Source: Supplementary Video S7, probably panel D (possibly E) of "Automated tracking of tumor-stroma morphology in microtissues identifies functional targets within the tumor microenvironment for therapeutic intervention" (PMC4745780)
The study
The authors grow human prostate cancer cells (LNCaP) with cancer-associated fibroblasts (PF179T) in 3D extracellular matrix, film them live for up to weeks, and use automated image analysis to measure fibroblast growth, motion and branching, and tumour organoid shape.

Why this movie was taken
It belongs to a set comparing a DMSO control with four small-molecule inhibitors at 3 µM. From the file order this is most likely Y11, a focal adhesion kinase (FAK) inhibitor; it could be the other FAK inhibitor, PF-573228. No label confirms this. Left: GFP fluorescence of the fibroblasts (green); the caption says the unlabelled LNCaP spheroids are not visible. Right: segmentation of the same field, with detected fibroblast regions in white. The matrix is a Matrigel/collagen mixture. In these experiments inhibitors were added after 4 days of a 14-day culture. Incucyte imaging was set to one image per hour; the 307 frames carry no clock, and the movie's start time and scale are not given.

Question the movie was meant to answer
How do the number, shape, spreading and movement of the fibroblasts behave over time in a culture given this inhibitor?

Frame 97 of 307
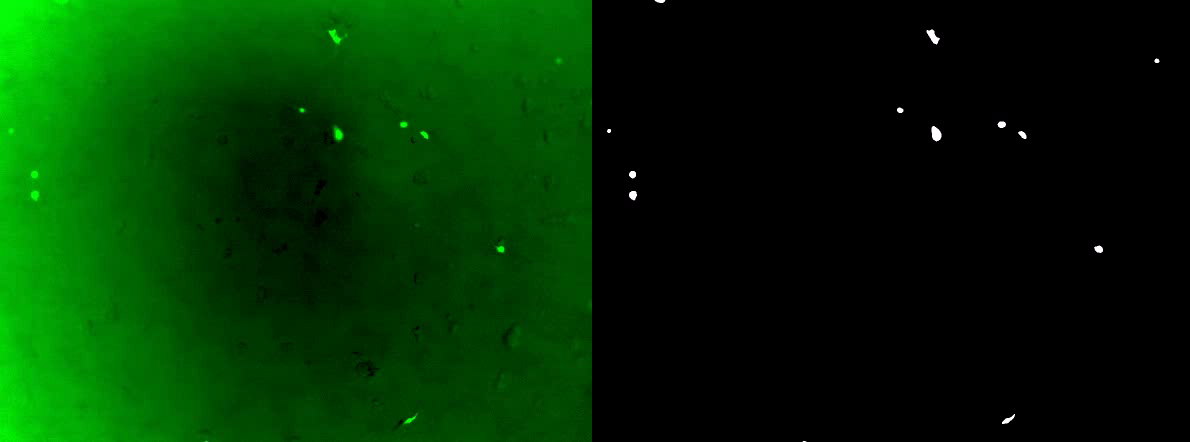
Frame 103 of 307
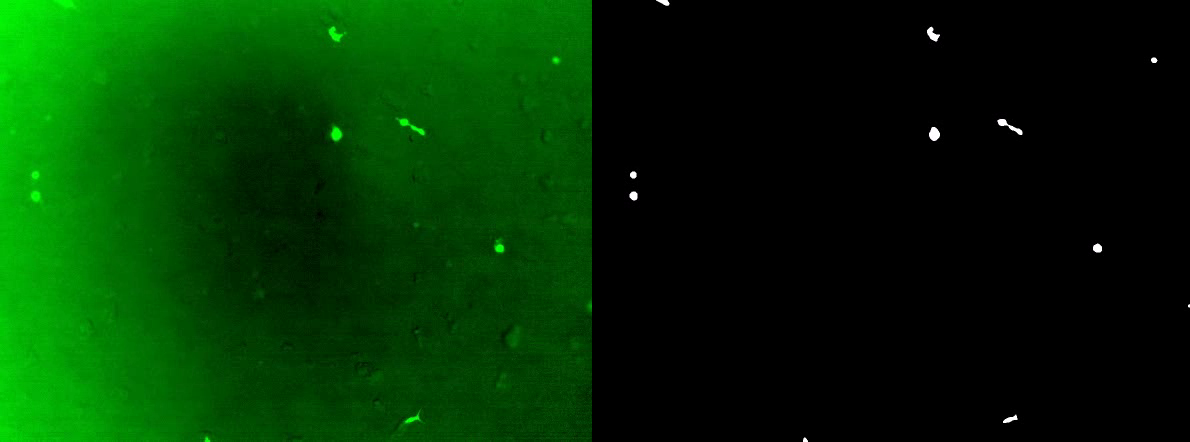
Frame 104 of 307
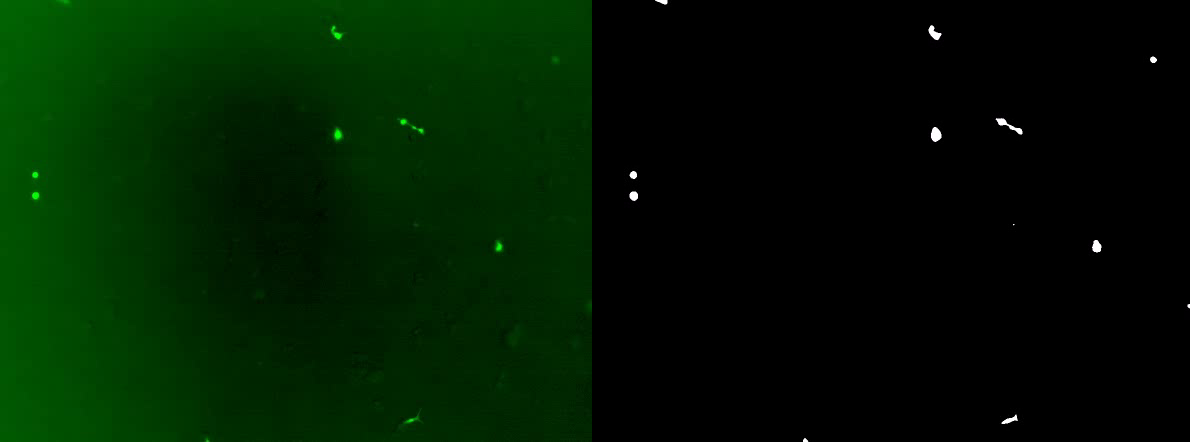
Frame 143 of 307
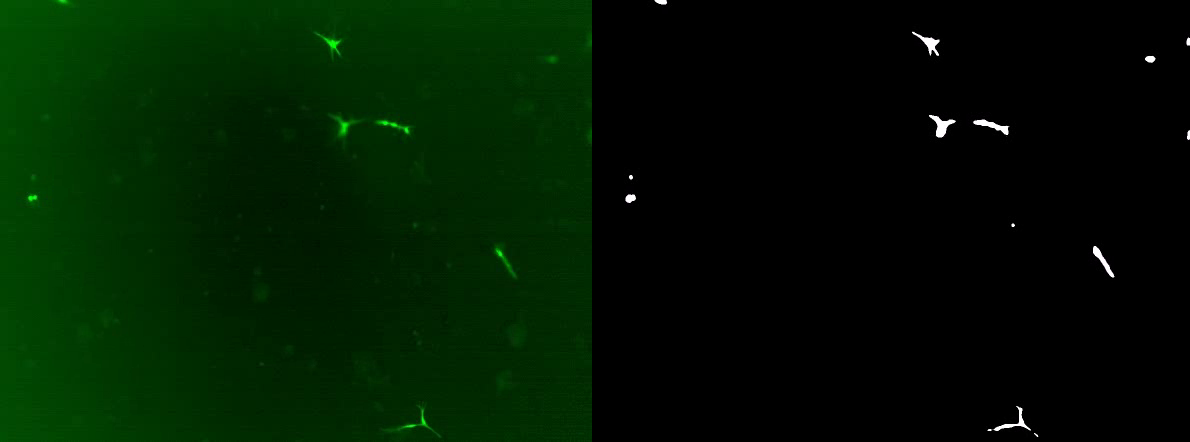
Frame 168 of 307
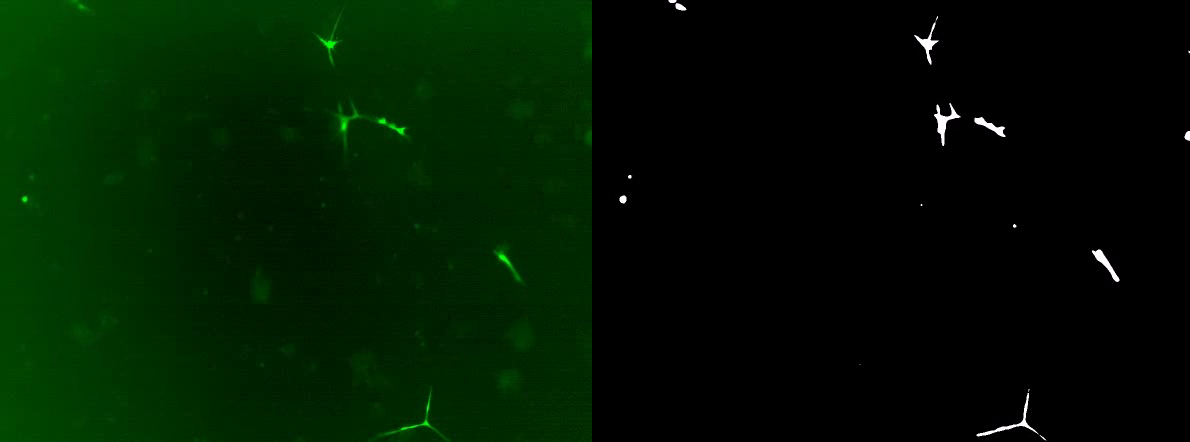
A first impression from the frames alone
Reversible beading of several fibroblasts after each shared plate disturbance. Seen: after the shared jump at 97, the upper-right link looks thin and beaded at 104. After 169 the same cells look beaded at 173-179, then become smooth and continuous by about 199. At 268 the right-hand spindle is two collinear bodies, the top cell is a dumbbell, and the right-edge beaded line is reduced to separate spots. The right-hand bodies rejoin as one rod by about 272 and the top cell regains a tapered, forked form. The notes treat these cell by cell, but together they look like one repeated response. Established knowledge: tubular cell processes can pearl when membrane tension or osmolarity changes or when actin is weakened. Inference: medium change may cause acute contraction or pearling, with adhesions at the ends persisting so the cell refills along the same line. Defocus and raised background at the same moments are the main rival, and some links were already uneven before handling.

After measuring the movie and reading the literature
Fibroblast arms partly shorten when plate is disturbed
At three moments when the whole culture plate was disturbed, probably for feeding or dosing, about half of the elongated fibroblast structures counted in one untreated and two drug-treated wells lost part of their visible length within one frame, and a few followed by eye later grew out again.

Two limits come first. A single focal plane cannot exclude cells leaving focus, and nothing here tests cause or mechanism. Also, an automated test of refilling proved uninformative.

What remains is narrower than reversible beading after every disturbance. Background jumps at frames 97, 169 and 267 occur in all five wells. At one frame per hour their spacing fits the Methods statement of medium change every third to fourth day; that they are medium changes is inferred.

In this well, 8 of 11 elongated objects lost at least 15% of their visible length in the jump frame, against 3 of 230 at control frames. The three largest one-frame losses of process signal fall at 267, 97 and 169. The clearest case is the right spindle: one rod at 266, two bodies at 267-270, one rod by 272. The top cell shortens from 41.5 to 35.5 pixels and reaches 48 at 280, though it had been shrinking beforehand. The upper-right link disappears at 97, returns by 100 and is lumpy at 104-110.

The DMSO well shows 13 of 35 and the PF-573228 well 12 of 24, so FAK inhibition is not required. Frame 97 is weak there: 3 of 14 and 1 of 11. Together, 33 of 70 against 45 of 1639 control objects. The FH-535 and PI-103 wells have few fibroblasts, yet dim objects vanish there too (23 of 38 and 13 of 15 at 267), so some of the measured loss is optical. Against a purely optical cause, disk blur yields at most 6 of 70 hits and blur never splits the spindle; brighter background without handling leaves processes visible; some cells are sharper yet shorter.

Several details fail. The right-edge line was in pieces by about frame 226-230. The upper-right pair was lumpy at 164-168 and still at 199. Loss is mainly at tips, and interior loss is zero in this well at 267. A DMSO branch broke up by 275-280. The spindle may be two cells.

Figures 2, 5, 6 and S9 and the passages read do not describe the response. Fibroblast protrusions retracting and regrowing after sudden stretch in 3D collagen are published (PMC3531413). Partial retraction after handling is likely (72%); pearling is not established (10%). It is chiefly a caution for shape measurements taken just after handling.

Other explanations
1) Defocus, plate re-seating and brighter medium hide thin processes. FOR: authors admit focus and autofluorescence errors; main stays blurrier after 267, DMSO 169 is defocused, dim objects vanish in FH-535 and PI-103. AGAINST: disk sham 6/70 at most; spindle split not reproduced; PF cells sharper yet shorter at 97; DMSO 170 sharp with the link missing, back at 174. Planar blur of a projected image cannot model a cell leaving the focal plane. As sole cause about 22%; as a contributor near certain.
2) Pearling. FOR: look of DMSO 97-101 and main 267-270. AGAINST: loss mainly at tips; interior ranks only 11-15 in PF and 12 in main at 267; lumps also away from handling. About 10%.
3) Spindle is two cells end to end, each rounding. FOR: off-centre lobe at 254-261. AGAINST: none decisive, no nuclear marker. About 40% for that one structure.
4) FAK-inhibitor effect. AGAINST: DMSO 13/35. About 3% that it is needed; whether inhibitors enlarge it (8/11 and 12/24 against 13/35) cannot be told from one well each.
5) Irreversible damage. FOR: a DMSO branch broke up by 275-280 and did not recover in view. AGAINST: spindle, top cell and link re-form. True for some processes.

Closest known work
PMC3531413 (opened, passages): fibroblasts in 3D collagen retract protrusions after a sudden stretch, and some then reinforce or re-extend within 30 min. Same: acute disturbance, 3D collagen, retraction, regrowth in some cells. Differs: controlled stretch, LifeAct confocal, minutes. Left as new: only that a similar loss appears to follow routine handling of a long-term CAF-tumour co-culture, in a control well too. Not opened, abstract openings only: PMC1318462 (serum stimulates collagen gel contraction, days), PMC8191289 (lipid-induced fibroblast contraction), PMC13627768 (mitochondrial pearling, shape resemblance only). Searches on pearling, cooling and medium change showed no direct match; limited searching, not proof of absence.

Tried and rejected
Total skeleton length: gain fall-backs gave false drops (main 179, 173). Raw loss in PF: false losses at 193, 203, 206; mostly removed by gain scaling, but non-event frames remain (tip 0.077 at 123, interior 0.084 at 271), and 97 in PF ranks only 12. DMSO interior loss at 97 is 0.005, rank 11. Persistence by fixed skeleton: control windows lose 0.09-0.27 by 12-20 frames, so recovery cannot be read from it. Automated refill: 29/33 hits passed, but 20/33 passed the loose test already at the event, so it does not prove recovery; recovery rests on a few cells by eye and two length profiles. FH-535 and PI-103: hits 2/15, 6/8, 23/38 and 5/14, 4/5, 13/15, not counted as repeats. Right-edge line and FAK specificity: rejected.

